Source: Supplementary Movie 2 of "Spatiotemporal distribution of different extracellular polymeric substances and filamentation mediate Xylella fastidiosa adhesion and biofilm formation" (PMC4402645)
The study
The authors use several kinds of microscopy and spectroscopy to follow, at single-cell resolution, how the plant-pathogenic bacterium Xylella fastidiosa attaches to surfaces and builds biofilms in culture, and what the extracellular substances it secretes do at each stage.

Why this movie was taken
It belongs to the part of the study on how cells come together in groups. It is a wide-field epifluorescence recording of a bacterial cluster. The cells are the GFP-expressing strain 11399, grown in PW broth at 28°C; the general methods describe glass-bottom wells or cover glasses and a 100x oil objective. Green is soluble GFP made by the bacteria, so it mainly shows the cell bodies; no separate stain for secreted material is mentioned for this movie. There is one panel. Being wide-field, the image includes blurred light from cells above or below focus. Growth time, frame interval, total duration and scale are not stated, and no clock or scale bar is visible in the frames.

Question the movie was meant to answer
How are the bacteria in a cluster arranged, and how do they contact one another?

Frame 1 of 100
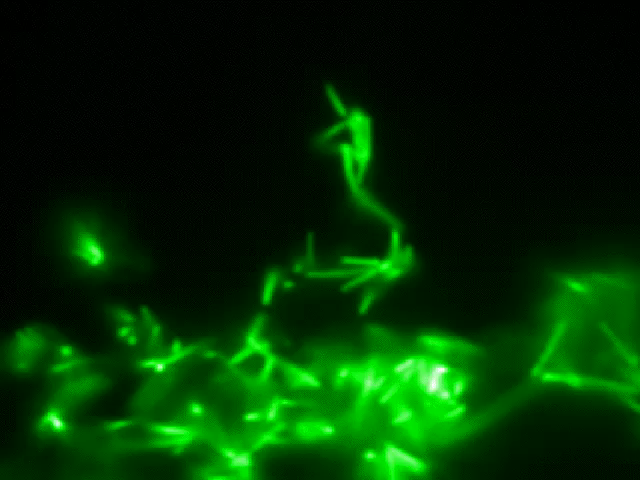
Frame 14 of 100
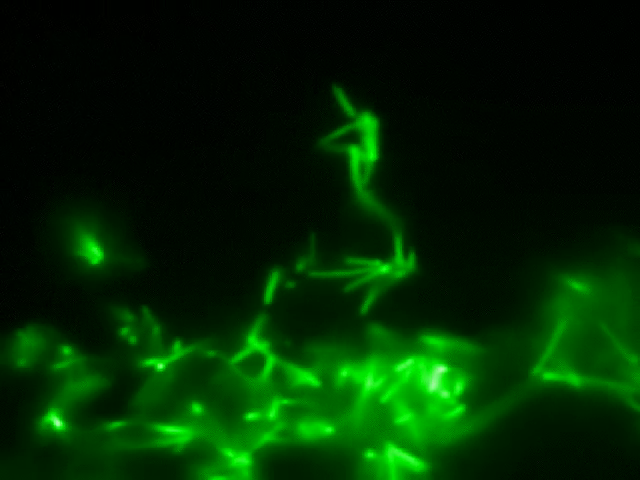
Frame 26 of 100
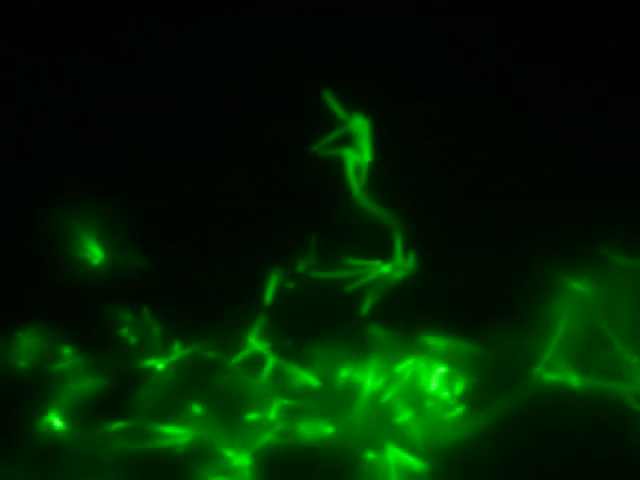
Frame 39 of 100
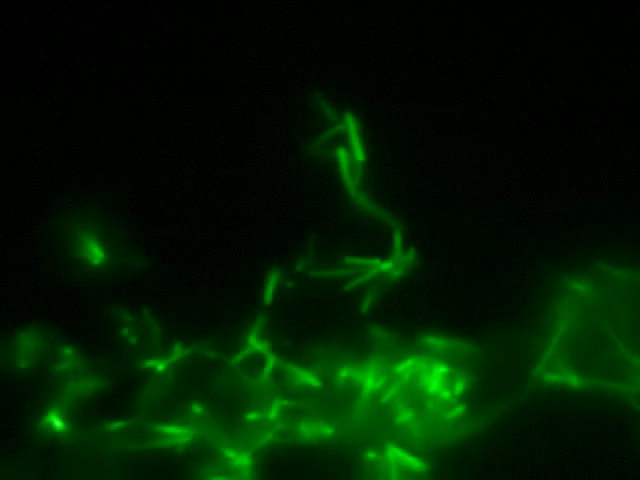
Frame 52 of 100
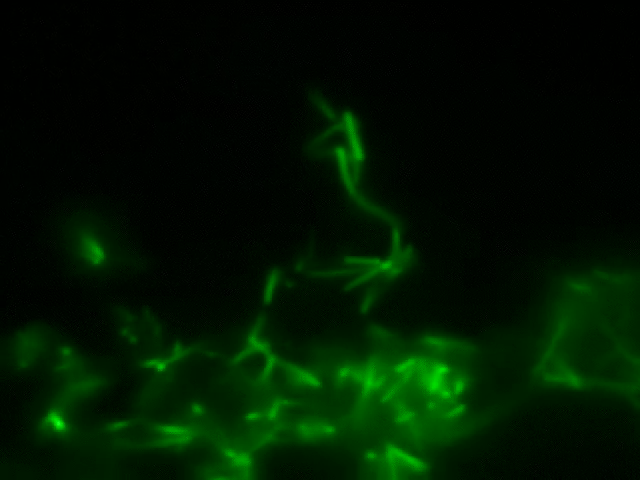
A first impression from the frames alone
A long, flexible, strand-like body carries the outer clump as a load-bearing tether, possibly one filamentous cell. Seen: the GFP strand is clearly longer than neighbouring rods and smoothly S-curved, with no obvious dark septum. It changes curvature with every clump swing (fanward in 32-40, 51-60 and 88-100; outward in 14-29 and 63-66), and the clump never detaches. Because soluble GFP fills the strand, at least part of it is cytoplasm rather than polymer. Known: the notes cite later work on elongated cells that connect clusters in this strain. Inference: a filamentous cell may act as a compliant structural beam. End-to-end rods joined by flexible junctions remain possible.

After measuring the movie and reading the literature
Swaying bacterial clump held by a bending strand
In one movie, a small clump of plant-pathogenic bacteria sways at the end of a curved fluorescent strand that bends as the clump moves and does not let go, but the images cannot tell whether the strand is one long cell or ordinary-length cells joined end to end.

The decisive tests, a membrane stain, photobleaching exchange and a known force, do not exist for this movie. Whether the strand is one cell, and whether it bears load, are therefore untested. Everything below concerns one strand in one movie.

A small clump of GFP-labelled Xylella fastidiosa sways beside an attached cluster. It moves over 23 px while the anchored cluster moves 1 px, with no duplicated frames. A curved strand links it to a hub of radiating rods and stays above background in 100 of 100 frames.

The claim of unusual length weakened on measurement. The dim curved section is 52 px, within the 33-63 px of 11 of 12 neighbouring rods; the twelfth is 82 px. Only if it continues into the bright rod at the clump end does it reach 92 px, longer than all twelve.

Continuity is also uncertain. No dark gap appears along the curved section, while a gap between two other rods is obvious. But brightness is uneven, it nearly triples where the strand meets the hub-side rod, and the outline narrows there. A small contrast dip near the clump-end junction is confounded by a crossing rod. Soluble GFP should be even within one cytoplasm, so at least one cell boundary is plausible; blur could imitate a step or hide a gap.

Bending is real in the image plane. The outer strand turns with the clump, rotation changes fastest at the hub-side bend, and the hub rod hardly turns. Focus changes do not follow the sway once bleaching and slow drift are removed, which argues against tilt as the whole cause. Mechanical models do not decide the anatomy. A smooth clamped beam fits as well as one hinge or better; two hinges fit best, closely followed by a hinge plus distributed bending. Rods joined end to end and one flexible long cell both remain possible, and I lean slightly to at least one junction.

The source paper already reports the underlying biology: polar junctions (Fig. 2, S3), curved elongated cells bridging clusters (Fig. 3) and their role as a framework. The follow-up quantifies such bridges, and bending of filamentous bacteria was measured in E. coli. What is left is a single dynamic view of a link flexing while it holds a free clump. None of the three other movies can test it. It is a modest addition to a known structure.

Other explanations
1. One elongated cell, s=0-92 (0.35). For: no gap, smooth curve, source Fig. 3a shows such curved bridges, cantilever fit. Against: length depends on including the upper rod; integrated signal is uneven; the 0.80 contrast dip at s=44 is confounded but unresolved; constant-curvature beams gave 0.33-0.50 deg/px at s=74-93 in synthetic movies, against 1.02 observed and 0.94 for a hinge.
2. Ordinary rods joined end to end (about 0.5, most of the 0.6 above). For: two-hinge fit, brightness step, polar junctions throughout this species' clusters. Against: no gap; the single-hinge position is poorly fixed (s=88, 95% 50-94); no hinge-only model is required by the data.
3. Apparent bending from tilt out of focus (0.1). For: the clump's top-left rod loses sharpness over the movie (0.109 to 0.071). Against: after removing the time trend neither that sharpness (r=-0.01) nor the strand/rod contrast ratio (r=0.01) follows the sway. Projected chord does follow it (r=-1.00), but the endpoint is sampled on a fixed normal and is not a material point, so this is not interpretable.
4. EPS filament holding GFP (0.05): cell-like width and brightness argue against; the paper does describe GFP in EPS.
5. Drift, bleaching or splice (below 0.02).

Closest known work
Nearest, opened: PMC4402645 (source), same strain and the same curved bridges; static, no bending measured.
PMC8651647 (opened in part): filamentous X. fastidiosa cells (about 10 and 15-16 um) interconnect clusters; passages read and keyword search (bend, flexib, mechanic, tether) gave no bending mechanics.
PMC3879274 (passages opened): filamentous E. coli bent by flow, flexural rigidity measured; not biofilm links.
PMC9326267 and PMC3022656: abstracts in search results only.
Left as new: one example of such a link visibly flexing while holding a free clump.

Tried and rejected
First tracing jumped to a neighbouring rod in late frames; replaced by ridge tracking, frames 1-86 only for bending. 'All bending at a hub hinge' was rejected after the cantilever comparison. My earlier statement that hinge plus beam fits best was wrong: two hinges fit slightly better. My earlier eye estimate of rod lengths (35-45 px) was too low and is replaced by measured lengths. Fan-rod orientation failed (angle wrap, sd 85 deg). Chord-length test is uninterpretable. Physical stiffness not attempted: no scale, clock or known force.

